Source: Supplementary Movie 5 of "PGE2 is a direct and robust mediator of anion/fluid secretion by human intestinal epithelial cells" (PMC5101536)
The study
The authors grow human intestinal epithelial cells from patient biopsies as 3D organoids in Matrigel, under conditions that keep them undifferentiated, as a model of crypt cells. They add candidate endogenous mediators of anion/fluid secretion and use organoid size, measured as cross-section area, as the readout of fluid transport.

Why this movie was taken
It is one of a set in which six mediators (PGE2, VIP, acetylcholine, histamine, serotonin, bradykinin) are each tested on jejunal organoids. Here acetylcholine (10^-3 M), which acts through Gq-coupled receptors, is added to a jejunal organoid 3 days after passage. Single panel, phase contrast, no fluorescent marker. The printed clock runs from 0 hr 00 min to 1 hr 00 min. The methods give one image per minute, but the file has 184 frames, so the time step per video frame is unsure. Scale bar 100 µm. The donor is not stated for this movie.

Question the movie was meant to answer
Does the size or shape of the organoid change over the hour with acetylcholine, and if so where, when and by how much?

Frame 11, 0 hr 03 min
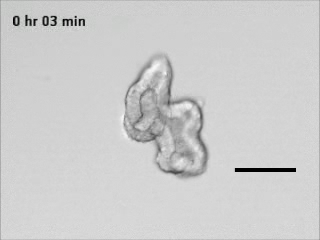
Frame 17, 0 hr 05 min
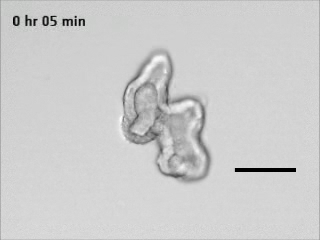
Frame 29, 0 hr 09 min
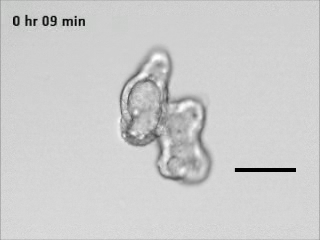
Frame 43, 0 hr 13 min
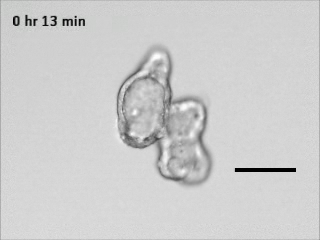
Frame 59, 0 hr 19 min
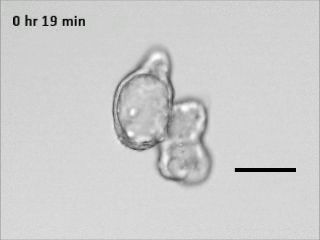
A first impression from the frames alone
Near-constant fluid entry that starts like a step, then shuts down over about 10-15 minutes. Taking the lumen widths and lengths in the notes and assuming depth equals width, lumen volume is about 58 pL at 5 min, 154 at 9, 257 at 13, 424 at 19, 555 at 26 and 601 at 34. Net filling is therefore about 24-28 pL/min from 5 to 19 min, then about 19, then about 6, then near zero. Extending the early line backward reaches zero volume near 2.5-3 min, when the cavity first becomes visible. The luminal surface expands several-fold during the linear phase, yet total inflow does not grow with it, as expected if a fixed number of cells each secrete at a fixed rate. A brief Ca2+ spike that decays would instead give a curve that slows from the start. This suggests secretion is capped by a saturated step (for example NKCC1 or K+ recycling) and later switched off, or is overtaken by back-pressure. The slowing widths seen by eye hide this pattern, and so would cross-section area.

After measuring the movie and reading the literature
Gut organoid stops filling half an hour in
In the one acetylcholine movie, the cavity of a human gut organoid fills quickly for about 20 minutes, has almost stopped by about half an hour and then shrinks slightly; whether filling began as a step at one fixed rate cannot be decided, because cavity depth was not recorded and the focus changed in the first minutes.

First, what this movie cannot test: lumen depth was not imaged, the start coincides with a change of focus, no blocker or Ca2+ record exists, and there is one acetylcholine organoid (1 of 1).

What is seen is a stop. The cavity in one lobe of the organoid fills for about 20 minutes, slows, and is nearly static by about 30-34 min. With depth equal to width, volume is 43 pL at 5 min, 200 at 13, 351 at 19, 490 at 34 and 512 at 41, then falls to 451 at 59. Slowing after 19 min and loss after 42 min appear in 9 of 9 measures, covering two tracker runs, four depth rules and the outer width. Slowing from the very start fits worst in all 9.

The first reader's constant rate is partly there. Lumen rate is 24-25 pL/min over 9-19 min but 15 at 5-9 min. That early deficit depends on depth: the 5-9 to 9-19 min ratio is 0.60-0.72 if depth follows width, but 0.99-1.16 if depth is constant. Wall conservation favours depth near width without measuring it. Evidence points both ways: outer width rises fast at 0-3 min, against a slow start, and slows within 9-19 min, against a flat plateau.

The step start is undecided. Fine contrast drops in the first 5 min here and in the serotonin movie, whose silhouette gains 11% by 5 min and then nothing; the acetylcholine silhouette gains 22.5%, so early swelling is probably partly real. Bradykinin shows no such contrast drop by 5 min.

A saturated transport step is untested. Flux per modelled surface is flat over 5-13 min, so fixed flux per area with later decay competes with fixed total inflow.

Among 5 other movies, PGE2 and VIP (2 of 5) go on filling to 55 min, histamine (1 of 5) slows unevenly, and serotonin and bradykinin (2 of 5) do not swell after 5 min. Fading of the acetylcholine response is the likeliest cause of the stop, about 55%, with leak or pressure the main rival.

The source paper calls the response 'weak and unsustained' and suggests tachyphylaxis. Its figures that include acetylcholine show stills and dose-response; time courses are for forskolin. Transient Ca2+-driven chloride secretion is known background. What remains new is one volume curve. Confocal depth with washout and re-addition would decide between the explanations.

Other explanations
1. Capped total inflow from a fixed number of cells (the first reader). Needs true 3D volume, a second organoid and transport blockers: none can be run here. For: 24-25 pL/min over 9-19 min while modelled lumen surface goes from 11,900 to 24,500 µm²; late constant silhouette rate in PGE2; constant depth gives 5-9/9-19 ratio 0.99-1.16. Against: ratio 0.60-0.72 with depth = width; outer width slows within 9-19 min; inflow per modelled surface is equally flat at 1.5-1.7 µm/min over 5-13 min, so constant flux per area followed by decay fits too; PGE2 and VIP are faster early. About 15%.
2. Back-pressure or leak overtaking continuing secretion. For: lumen -3.3 pL/min after 42 min. Against: PGE2 and VIP organoids keep filling at larger size, but in different organoids. About 25%; can add to fading.
3. Focus or geometry sets the early shape. For: fine/coarse contrast falls 0.89 to 0.71 by 5 min in ACh, and also in serotonin (0.79 to 0.67), whose silhouette gains 11% by 5 min and then nothing. Against as a full account: bradykinin contrast stays at 0.75 to 5 min, so the shift is not in every movie, and the ACh silhouette gains 22.5% by 5 min, twice the serotonin gain, so some early swelling is probably real. About 85% that it contributes to onset; it does not explain the shutdown, since contrast is steady (0.71-0.73) from 5 min.
4. Lumen fluid comes from shrinking cells. Against: wall cross-section changes little after 3 min; before that untested. Below 10%.

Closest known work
Nearest: PMC5101536 (opened). Same: this movie, ACh swelling called unsustained with tachyphylaxis suggested; linear then plateau area curves for forskolin. Different: no minute-by-minute ACh curve. Left as new: one lumen-volume curve for one organoid, timing the stop at about 30 min and showing slight shrinkage after 42 min.
PMC7354088 (opened by keyword): states as background that Ca2+-dependent chloride secretion is rapid and transient and that EGF limits it; monolayers, no organoid volume in the passage read.
PMC11082751 (opened by keyword): mouse organoid lumen size over hours with TNF; carbachol used for Ca2+ imaging in the passages read.
PMC10937908 (opened by keyword): automated lumen area with CFTR drugs and forskolin.
PMC12777511 (opened by keyword): initial swelling rate with forskolin.
PMC6802608 (not opened; search listing): carbachol-induced secretion and ANO1.

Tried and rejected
First polar tracing caught outer edges before about 12 min; dropped. Mixed hand/automatic series jumped at 12-13 min (171 to 223 pL); replaced, and that script failed before its outer-width part. Second tracker run follows a wall fold after about 11 min and gives a weaker early rise (14.8, 19.0, 21.3 pL/min); reported, not preferred. My earlier wording that an S-shape is shown and a step start excluded is withdrawn: it depends on the depth rule. Silhouettes are focus- and halo-sensitive; the VIP one jumps at 7-9 min and fails at 59 min. Residual-bootstrap intervals ignore autocorrelation. Titles and abstracts returned by 8 searches held no minute-scale cholinergic lumen-volume curve that I recognised; limited search.

